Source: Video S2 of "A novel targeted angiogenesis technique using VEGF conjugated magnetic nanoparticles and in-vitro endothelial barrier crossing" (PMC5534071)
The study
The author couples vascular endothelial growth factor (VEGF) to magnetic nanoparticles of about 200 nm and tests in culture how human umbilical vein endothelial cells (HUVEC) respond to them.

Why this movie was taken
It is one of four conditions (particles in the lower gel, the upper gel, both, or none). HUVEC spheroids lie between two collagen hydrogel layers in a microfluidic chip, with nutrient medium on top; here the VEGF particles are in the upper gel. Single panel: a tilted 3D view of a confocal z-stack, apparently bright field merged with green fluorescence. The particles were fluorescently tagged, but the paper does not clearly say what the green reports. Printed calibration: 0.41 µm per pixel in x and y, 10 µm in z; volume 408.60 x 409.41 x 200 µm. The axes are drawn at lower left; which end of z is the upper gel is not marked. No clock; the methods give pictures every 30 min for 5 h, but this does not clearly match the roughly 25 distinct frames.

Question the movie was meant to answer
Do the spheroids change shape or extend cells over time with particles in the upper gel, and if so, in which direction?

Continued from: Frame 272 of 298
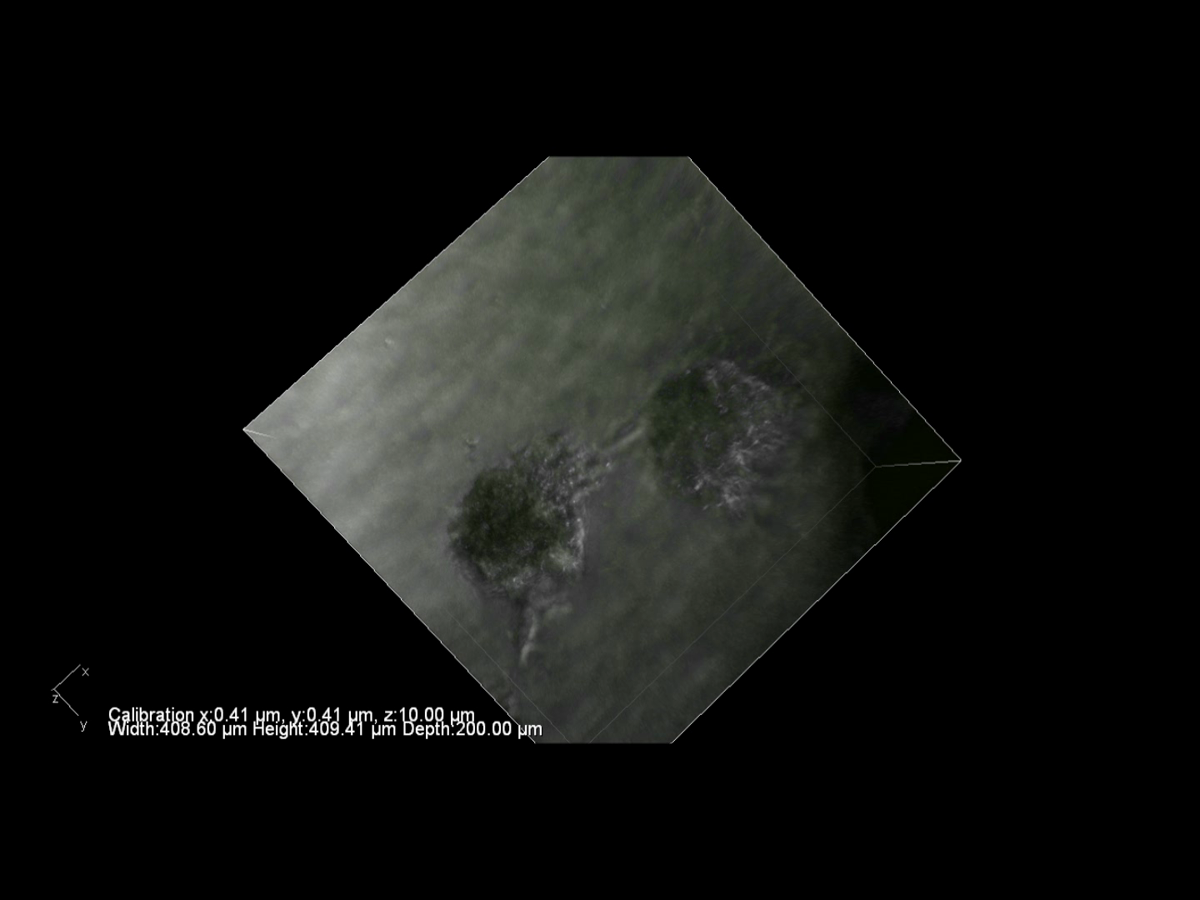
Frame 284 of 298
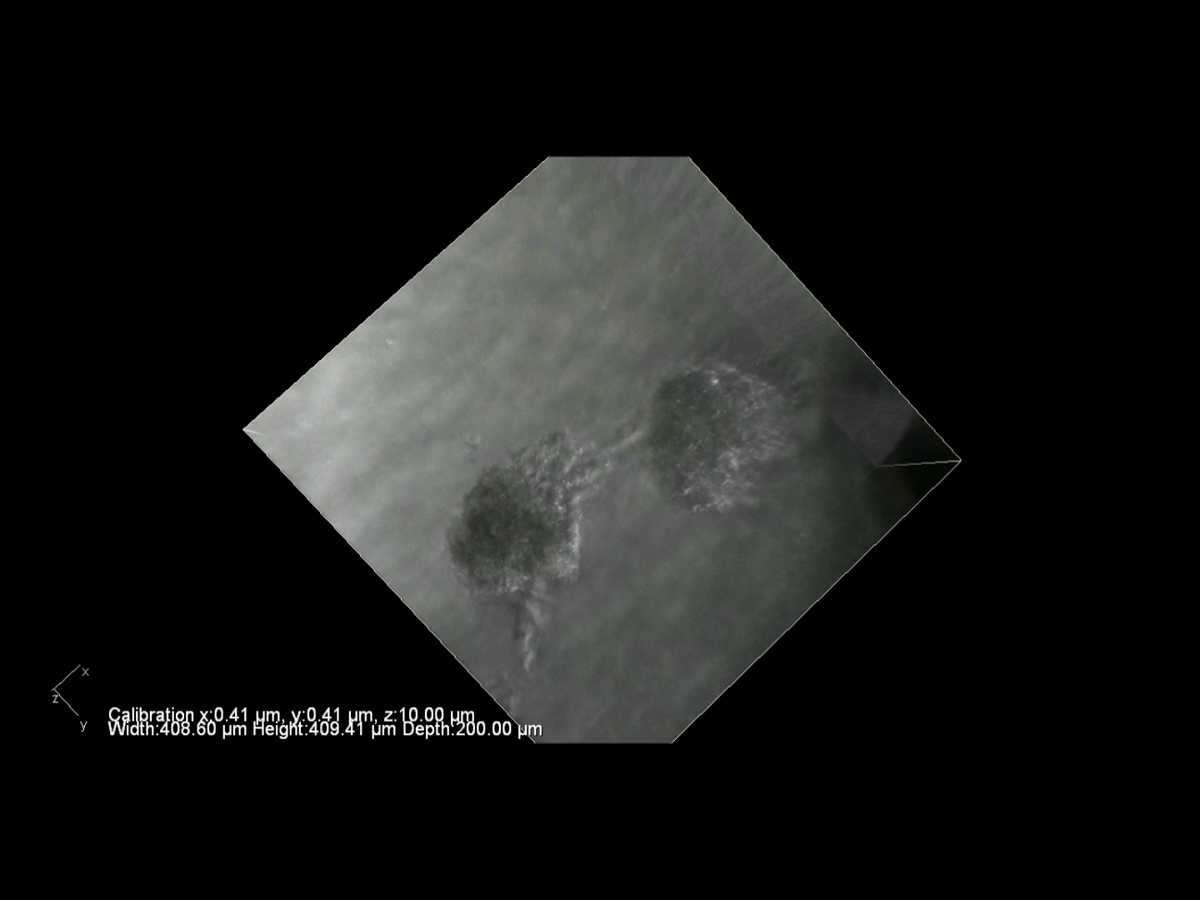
The endothelial cells keep both lateral connections but rearrange along them, without clear new outgrowth. The second spheroid's process loses a short side branch near its base and separates into two bright segments, its outer end shifting roughly 6 to 8 µm outward. Cells may be retracting the branch and bunching along a collagen track, or a neighbouring depth is now sampled.

The gap strand holds its line, its brightest part lies nearest the first spheroid, and it appears to meet that spheroid's margin. Persistence through the surrounding changes favours a collagen track kept under actomyosin traction, perhaps with a cell that has nearly crossed it. Refractile flecks spread over the first spheroid's face while its outer fringe stays short, consistent with surface cells loosening.

The whole volume brightens in this one recording step while the fluorescence share falls in gel and cores alike. The movie with particles in both layers brightens in the same way at its last recorded image, so this probably reflects a recording or display change, not particle loss or uptake. Growth toward the VEGF layer remains unshown.

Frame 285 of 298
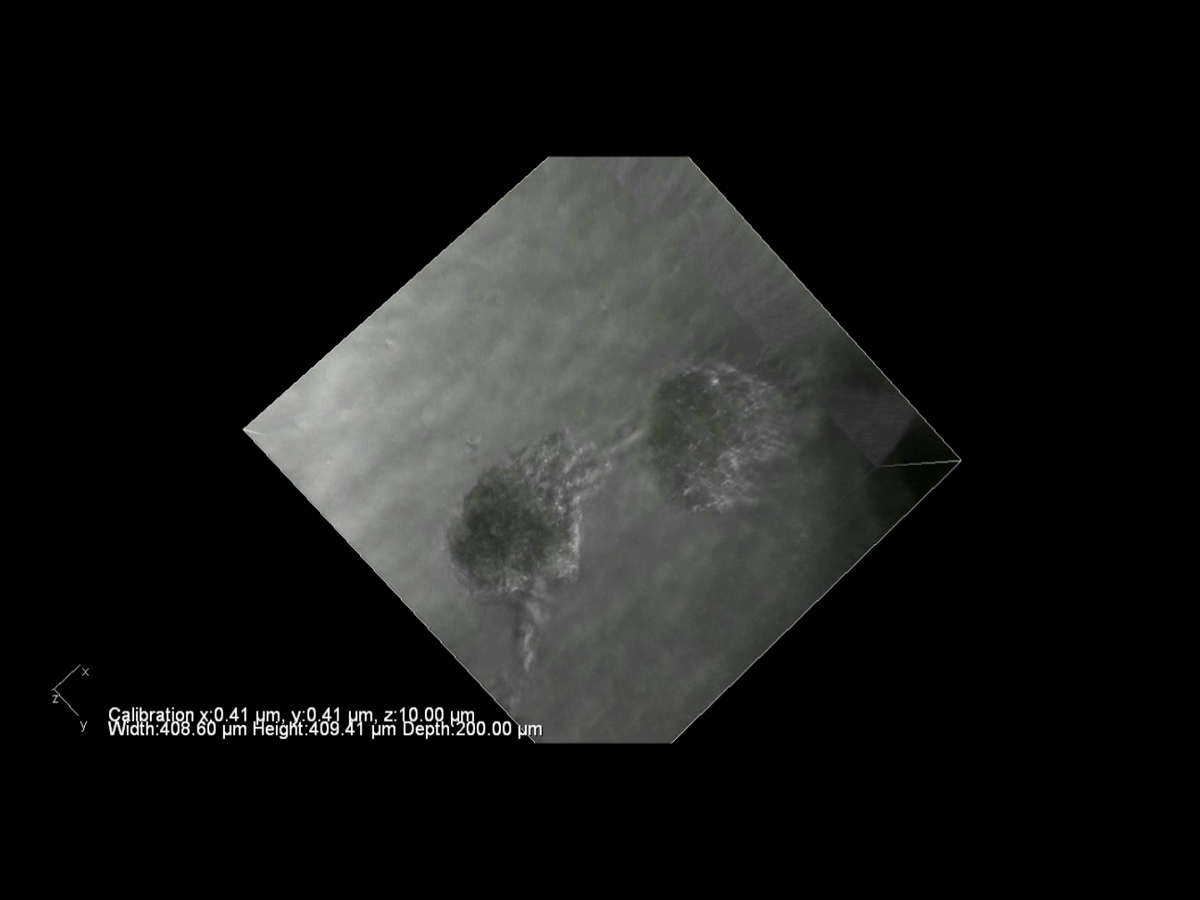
The endothelial cells show no resolvable movement over this single frame step. The second spheroid keeps its kinked, beaded process with the outer end in place, the flecks in its lobe hold their pattern, and the gap strand still meets the first spheroid's margin. Both frames probably belong to the same held time point, so the stillness says nothing about whether the process has stopped retracting or the collagen track is under steady actomyosin tension.

At most, the faint, patchy fluorescence varies slightly across gel and spheroids, without gathering at the cells or along either connection. That gives no sign of particle movement or uptake. Growth toward the VEGF layer remains unshown.

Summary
Endothelial spheroids are held together by junctions, while their surface cells grip collagen through integrins and pull with actomyosin. In other work, VEGF–VEGFR2 signalling loosens junctions and promotes invasion, but that pathway is not visible here. The movie holds eleven recorded images, the last starting at frame 284. This matches one image every 30 min for 5 h, so pauses within a held image mean nothing biological.

At frame 1 both spheroids are compact with a short fringe. By frame 44 (probably 1 h) the first spheroid (farther from the gel's specks) sends out streaks, and by frame 91 the second bears radial spikes of about 10–25 µm. Around frame 134 many spikes shorten, a strand of 40–50 µm sharpens in the gap, and a streak lies beyond the second spheroid's opposite side. Both then move away from the second spheroid: the gap body parts from its margin by 181 and nears the first spheroid by 224, while the opposite streak's outer end advances about 30 µm between frames 104 and 224. By 271 that streak is joined to the spheroid as a process of about 50 µm, and by 284 it is two segments in line. Refractile flecks spread over both spheroids as the dark cores narrow. The cells probably changed from general probing to outgrowth along a few collagen tracks, although shifts in sampled depth may contribute.

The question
The movie answers this partly. The spheroids do change shape and appear to extend: they are rounded at frame 1, spiky at 91, and have a gap strand and an opposite-side process at 271 and 285. Nearby specks move only a few micrometres in all, so drift does not explain this. Cells cannot be separated from taut collagen, so true sprouting is not proven.

The visible direction is lateral: first around the margins, then mainly toward the neighbour and, for the second spheroid, the opposite side. Growth toward the upper, VEGF-bearing gel is neither shown nor excluded, because the upper end of z is unmarked and this view shows vertical extension poorly. Even the side view with particles in the lower gel smears spheroids along z. The particle-free spheroid roughens but stays rounded, without a separate long extension; with particles in both layers, the spheroid forms blunt corners and short lateral processes. This suggests a particle or VEGF effect on outgrowth, but each of those movies shows one spheroid at a different viewing angle. The control has no comparable green signal, so the gel's fluorescence probably comes from the particles.

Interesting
1. The body in the gap stays on one line and moves roughly 15–20 µm toward the first spheroid (frames 134, 224, 285). A cell may be crossing along a collagen track; in other gels, contracting cells form visible fibre bands between them within a few hours, and such bands can serve as migration tracks (PMC10400639). Confidence is moderate for movement, low for a cell. Labelled nuclei, reflection imaging of collagen, myosin inhibition and isolated spheroids would test this.

2. Many short spikes (frame 91) give way to few prominent extensions (frames 224–285). Better-anchored protrusions may persist, or Notch may limit tip cells. Confidence is low to moderate for the change and low for either mechanism. Mosaic-labelled cells could be tracked at fine z-steps, with and without Notch inhibition.

3. Flecks spread over both spheroids, mainly on one side, as the dark cores narrow (frames 1, 224, 285). The particle-free spheroid's surface also breaks into flecks, all around its rim, so the loosening need not depend on VEGF, and the one-sidedness may come from the tilted view. Confidence is low. Labelling nuclei and VE-cadherin, and repeating with the chip rotated, would help separate these explanations.

